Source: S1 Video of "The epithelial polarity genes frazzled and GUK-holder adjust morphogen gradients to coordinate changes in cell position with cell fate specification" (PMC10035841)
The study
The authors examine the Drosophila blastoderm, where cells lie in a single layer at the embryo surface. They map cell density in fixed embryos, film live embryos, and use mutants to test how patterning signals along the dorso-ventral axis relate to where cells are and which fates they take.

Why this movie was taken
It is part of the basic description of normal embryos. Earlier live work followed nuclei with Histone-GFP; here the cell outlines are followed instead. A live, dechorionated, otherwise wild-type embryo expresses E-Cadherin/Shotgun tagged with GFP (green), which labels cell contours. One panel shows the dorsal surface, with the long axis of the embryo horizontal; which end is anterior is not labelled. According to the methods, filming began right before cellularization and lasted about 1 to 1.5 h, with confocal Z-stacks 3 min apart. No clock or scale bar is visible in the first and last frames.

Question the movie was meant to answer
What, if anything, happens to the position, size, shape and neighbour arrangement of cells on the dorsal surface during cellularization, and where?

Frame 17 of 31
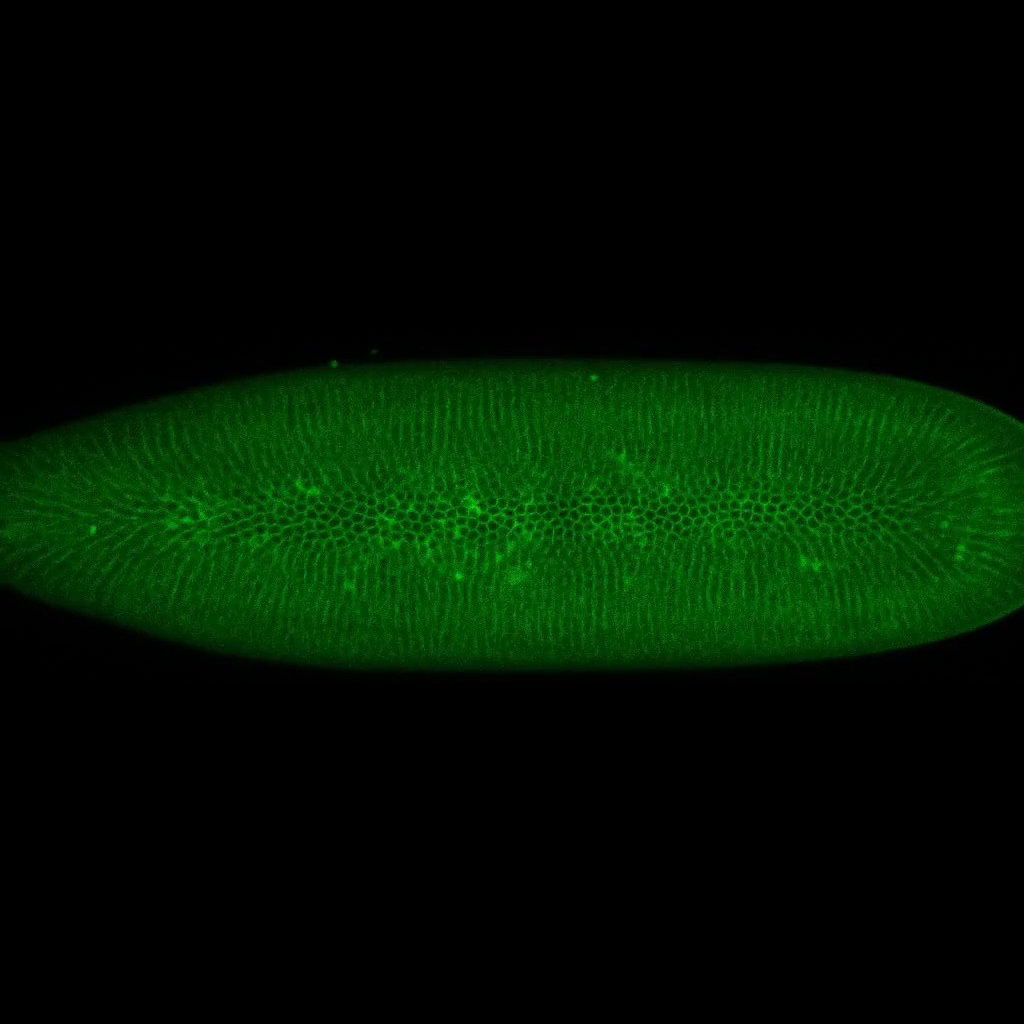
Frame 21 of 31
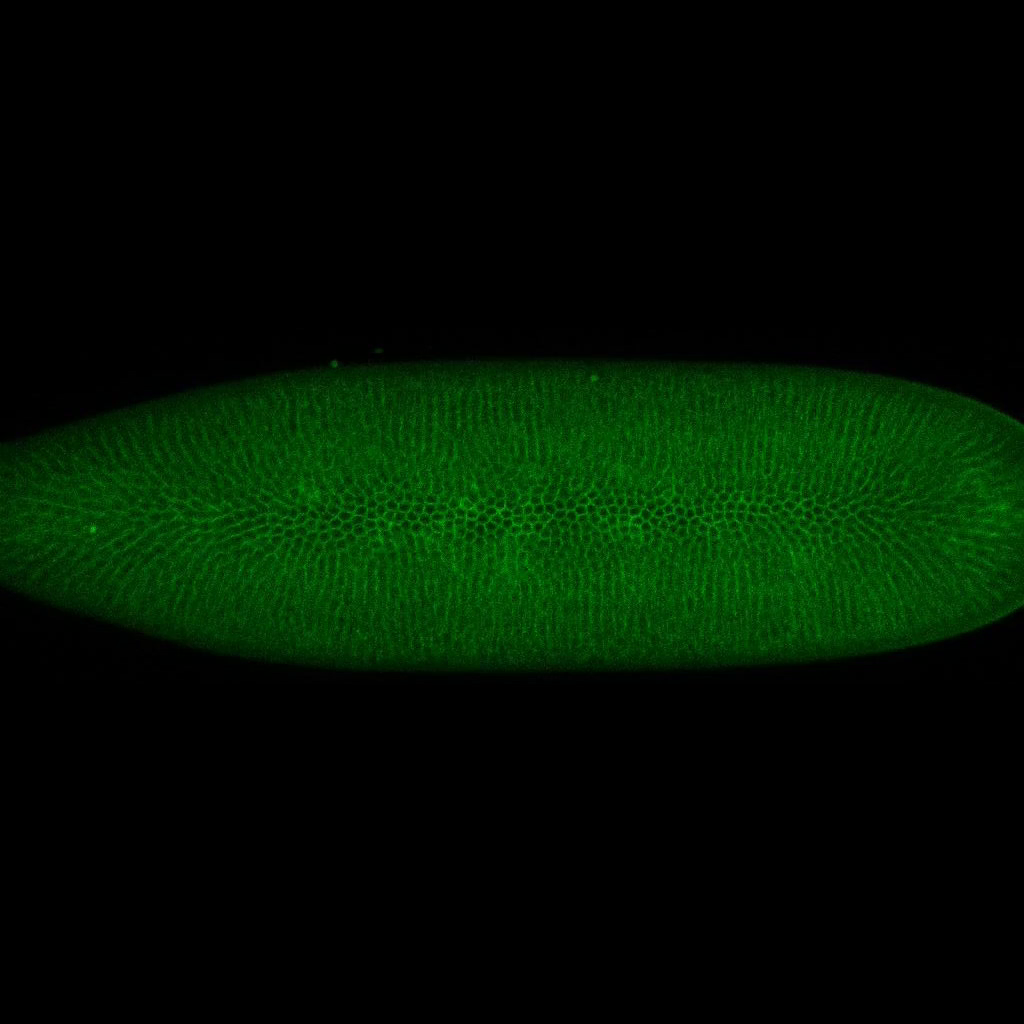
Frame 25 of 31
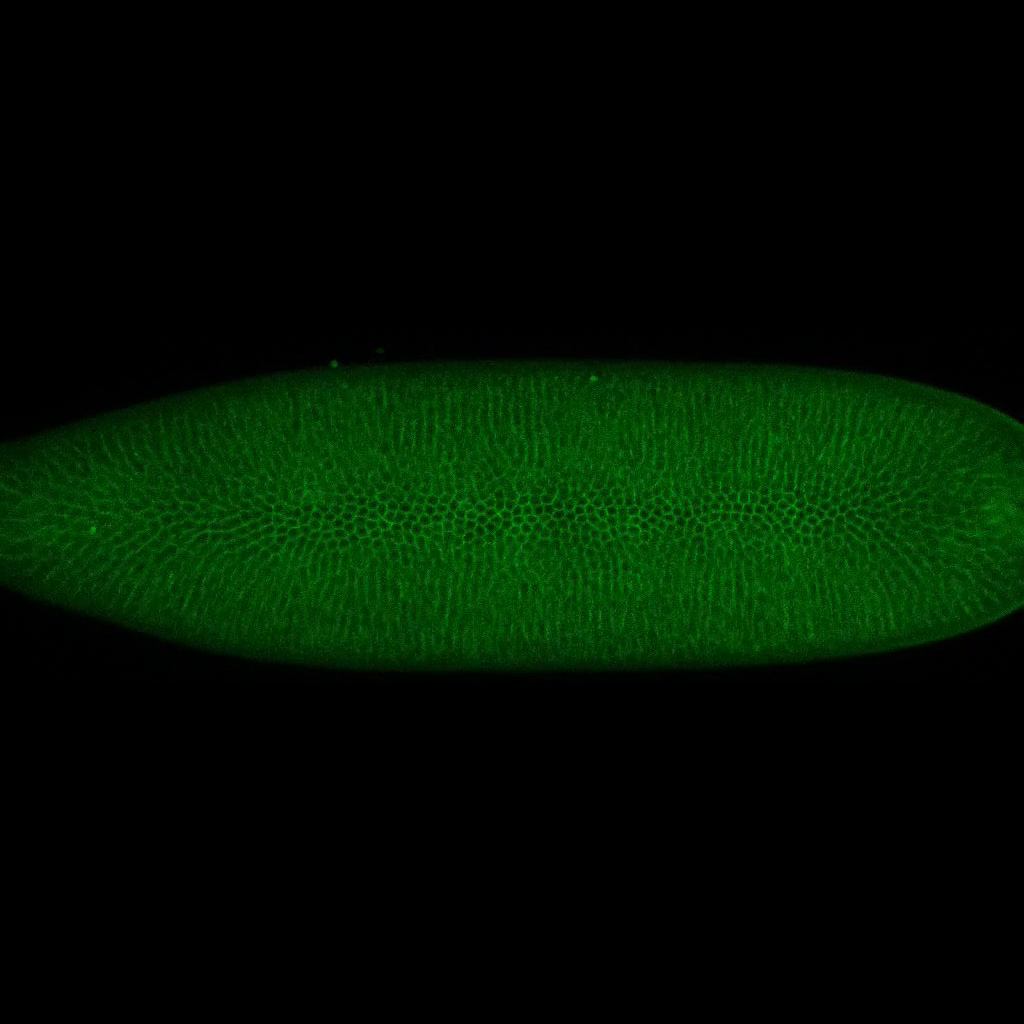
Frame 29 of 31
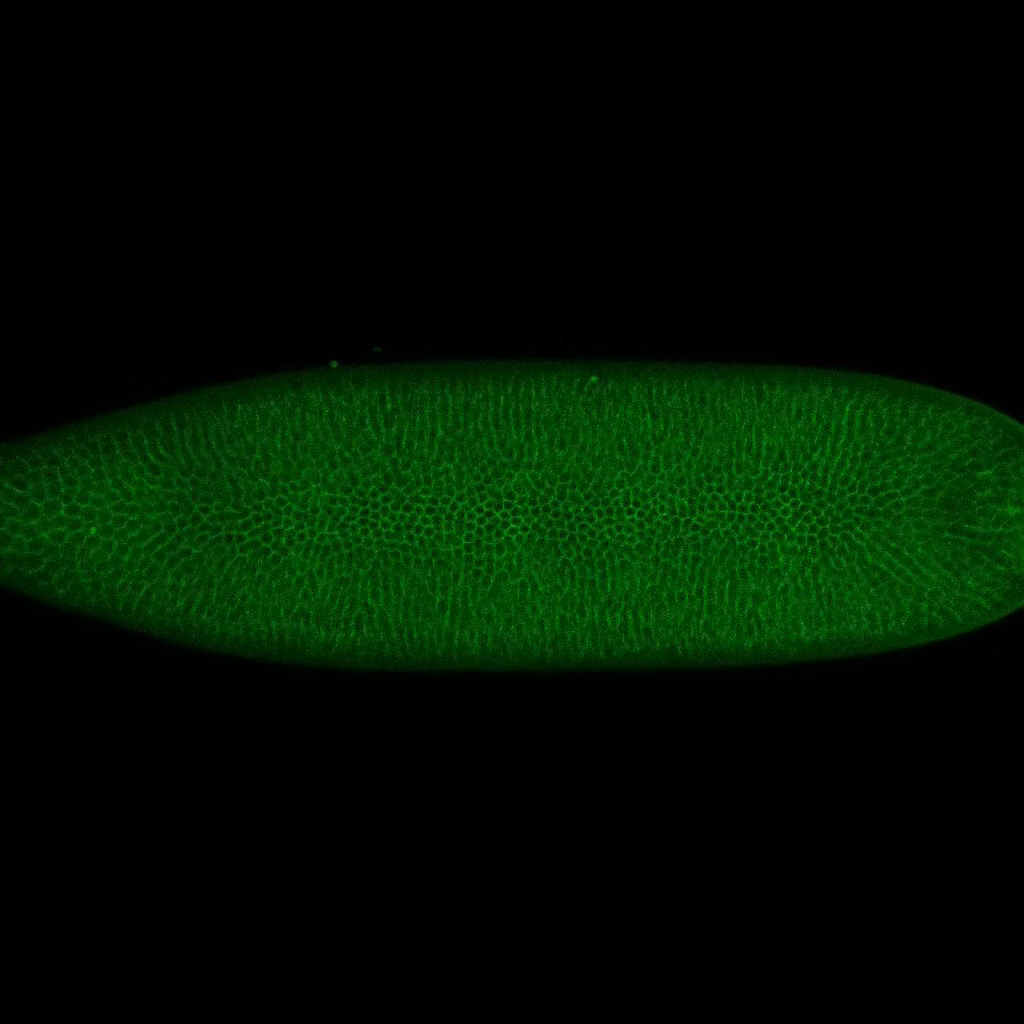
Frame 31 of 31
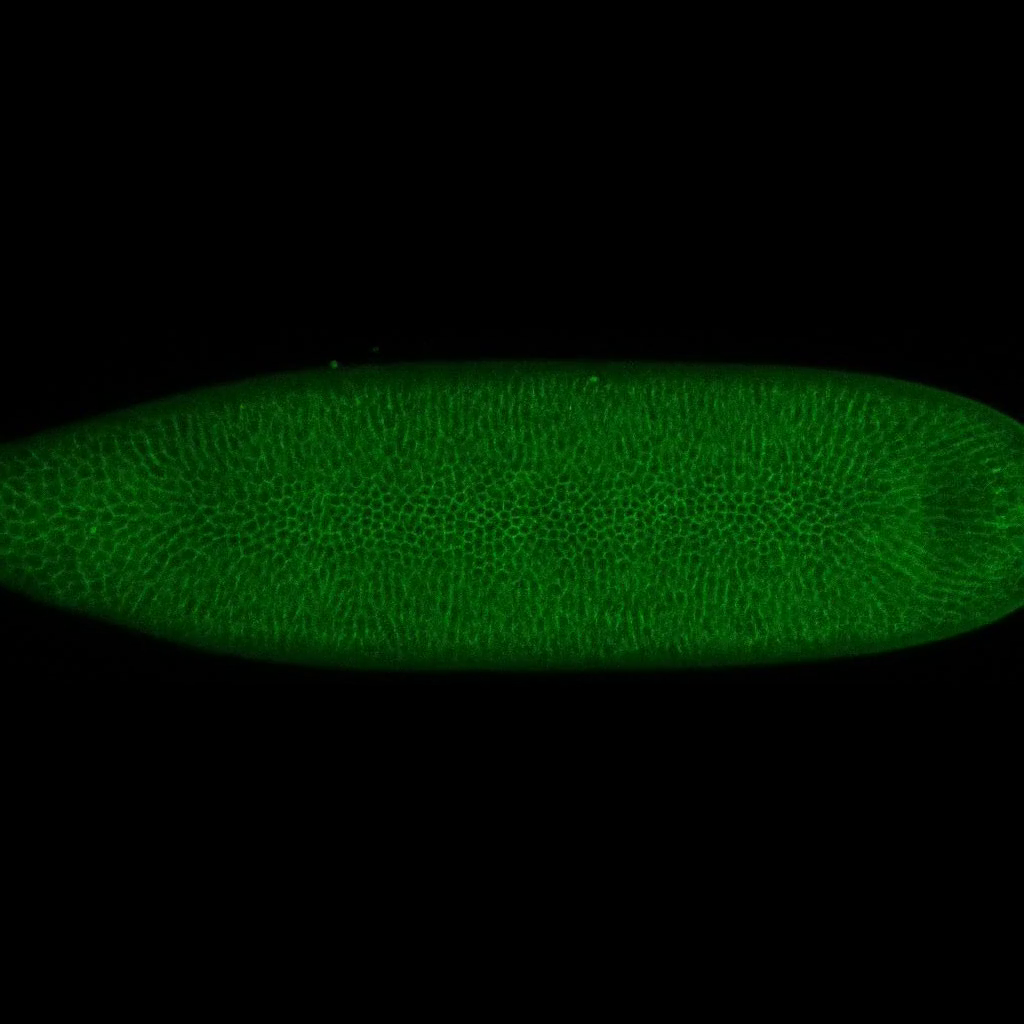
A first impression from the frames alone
The two ends decouple: blunt-end cells reverse toward their pole and end at a sharp transverse edge while tapered-end cells keep converging. Seen: whole outlines near the blunt pole stop moving inward from about frame 26 and return by half to one cell width. In frame 31 a diffuse E-Cadherin zone ends at a sharp transverse edge beside a darker area crossed by lines running toward the pole. Tapered-end cells still move the other way, so stage drift or focus change does not explain it. Inference: if the blunt end is posterior, this could be the first pull or tilt of the midgut primordium, arriving before tapered-end convergence has ended, so two flows would overlap in time. The cause is not shown.

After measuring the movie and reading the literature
Fly embryo's blunt-end cells turn back toward pole
In the last four distinct time points of one live fly embryo, dorsal cells near the blunt end stop sliding toward the middle and move ever faster back toward their own pole, while cells at the tapered tip merely stop; the simplest, untested, reason is that gastrulation is starting at the posterior end.

What cannot be tested comes first: this is one embryo, its blunt pole lies outside the image, and there are no depth stacks, myosin marker or mutants. The motion is measured; its cause is not.

During cellularization, dorsal cells of the fly embryo slide from both ends toward the middle, as is well known (PMC1794437) and as the source paper describes. The first reader noticed that the two ends part company at the end.

The pixels support this with corrections. Only 20 of 31 frames are distinct, so the claim rests on four time points. Fixed specks show no drift that could matter. Near the blunt pole, all 28 cell-sized patches that could be followed throughout, of 55 placed, moved inward and then back; 26 of 28 sped up at each step, and the median return is about two cell spacings, more than the reader said. Further in, 52 of 52 followed patches (55 placed) reversed later and less. None of 66 middle patches and none of 104 at the tapered end did so. Patches overlap, and half of those nearest the pole were lost in some step. The turning point moves inward, the sheet stretches and its density falls by about a quarter.

The reader was half right about the tapered end. Cells at x 200-300 keep converging to the last frame (66 of 66), but the tip slows in the same step as the blunt end and stops (36 of 38 at rest). That shared slowing speaks for a partly embryo-wide change.

The 'sharp edge' is weaker. A brightness step is present in frame 31 and faintly in frame 29, but it spans about a cell or more and compression sharpens it. A depression and a depth step in a projection fit equally well.

My best guess, about two in three, is the start of gastrulation at the posterior end. Midgut cells constrict at about this time, after a dorsal contraction, and pull on neighbours (PMC4636290). An accelerating, pole-centred, stretching motion fits a pull better than a recoil, which should slow; fading convergence says that cellularization is ending. That the blunt end is posterior is itself inferred.

The passages and figures opened from the paper do not report it, and its other movie shows no pole. What remains new is small: the timing and extent of this reversal on the dorsal midline. A practical point: late cell positions near the blunt pole in this 'cellularization' movie should not be read as part of the cellularization pattern. Filming the pole with a myosin marker, in normal and fog embryos, would decide.

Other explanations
1. Release or recoil when the pole-to-middle flow ends (20% as main cause). For: both ends slow in the same step, 25-26, and convergence fades everywhere. Against: speed rises 2, 6.5, 17 px instead of decaying, and the tapered tip stops instead of returning (0 of 38 reverse by >3 px). Not excluded: the two ends may simply carry different tension.
2. Projection or labelled-depth shift as the source of the motion (10%). For: if this movie is a maximum projection (stated in the passages read only for fixed images), tilted cells near a pole would appear to shift outward, and labelled E-cadherin may change depth at this stage. Against (inference, not tested without stacks): whole outlines are followed as far as x=840, where the sheet looks flat, and the other end shows no comparable shift. For the frame-31 EDGE alone, a projected depth step is about as likely as a real shoulder or depression.
3. Stage drift or roll (under 2%): fixed specks still, 0 of 66 middle patches reverse.
4. Blunt end is anterior and this is a head movement (about 3%): no cephalic furrow was seen at either end; shape argues against.

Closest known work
Nearest, opened: PMC4636290 (Lye 2015). Same: an early dorsal contraction, then midgut apical constriction 1.5-3.5 min before germband extension, and midgut invagination stretches neighbouring tissue along AP. Differs: the stretch is measured in the ventral germband; the dorsal near-pole reversal is not described in the passages read. Left as new: only its timing and extent on the dorsal midline, in one embryo.
PMC1794437 (opened; Keranen 2006): nuclei flow from both poles to the middle, more dorsally, up to 20 um. Same first phase; no reversal in the passages read.
PMC5843464 (opened; Streichan 2018): flow switches from a pre-furrow dorsal sink to furrow and then extension flows. Same switch; near-pole dorsal AP timing is not in the text read, but its flow fields may contain it.
PMC4846315 (opened; Rauzi 2015): dorsal cells stretch along DV during furrowing, and the midgut shifts dorsally toward the end. Other axis.
PMC7054018 (opened; Martin review): fog-dependent midgut invagination, mechanical relay, attachment to the envelope.
PMC11081494 and PMC13060839: search entries only. Bailles 2019: cited in the review, not read.

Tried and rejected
Template search limited to 10 px saturated in the last step; repeated to 26 px and with a forward-backward check. Counting 31 frames as 31 times: rejected, 20 are distinct. Matching near x 70-100 of the tapered midline is spoiled by a fixed bright spot and a tapered patch at x 130 by weak matches (0.47). Lost in the last step: patch (905,545), and y=570 at x 920-950, where one match even gave 0 px (correlation 0.38-0.61); excluded as unreliable. Compression as the whole cause of the edge: rejected, but it adds sharpness. S2 as replicate or control: no pole in view.

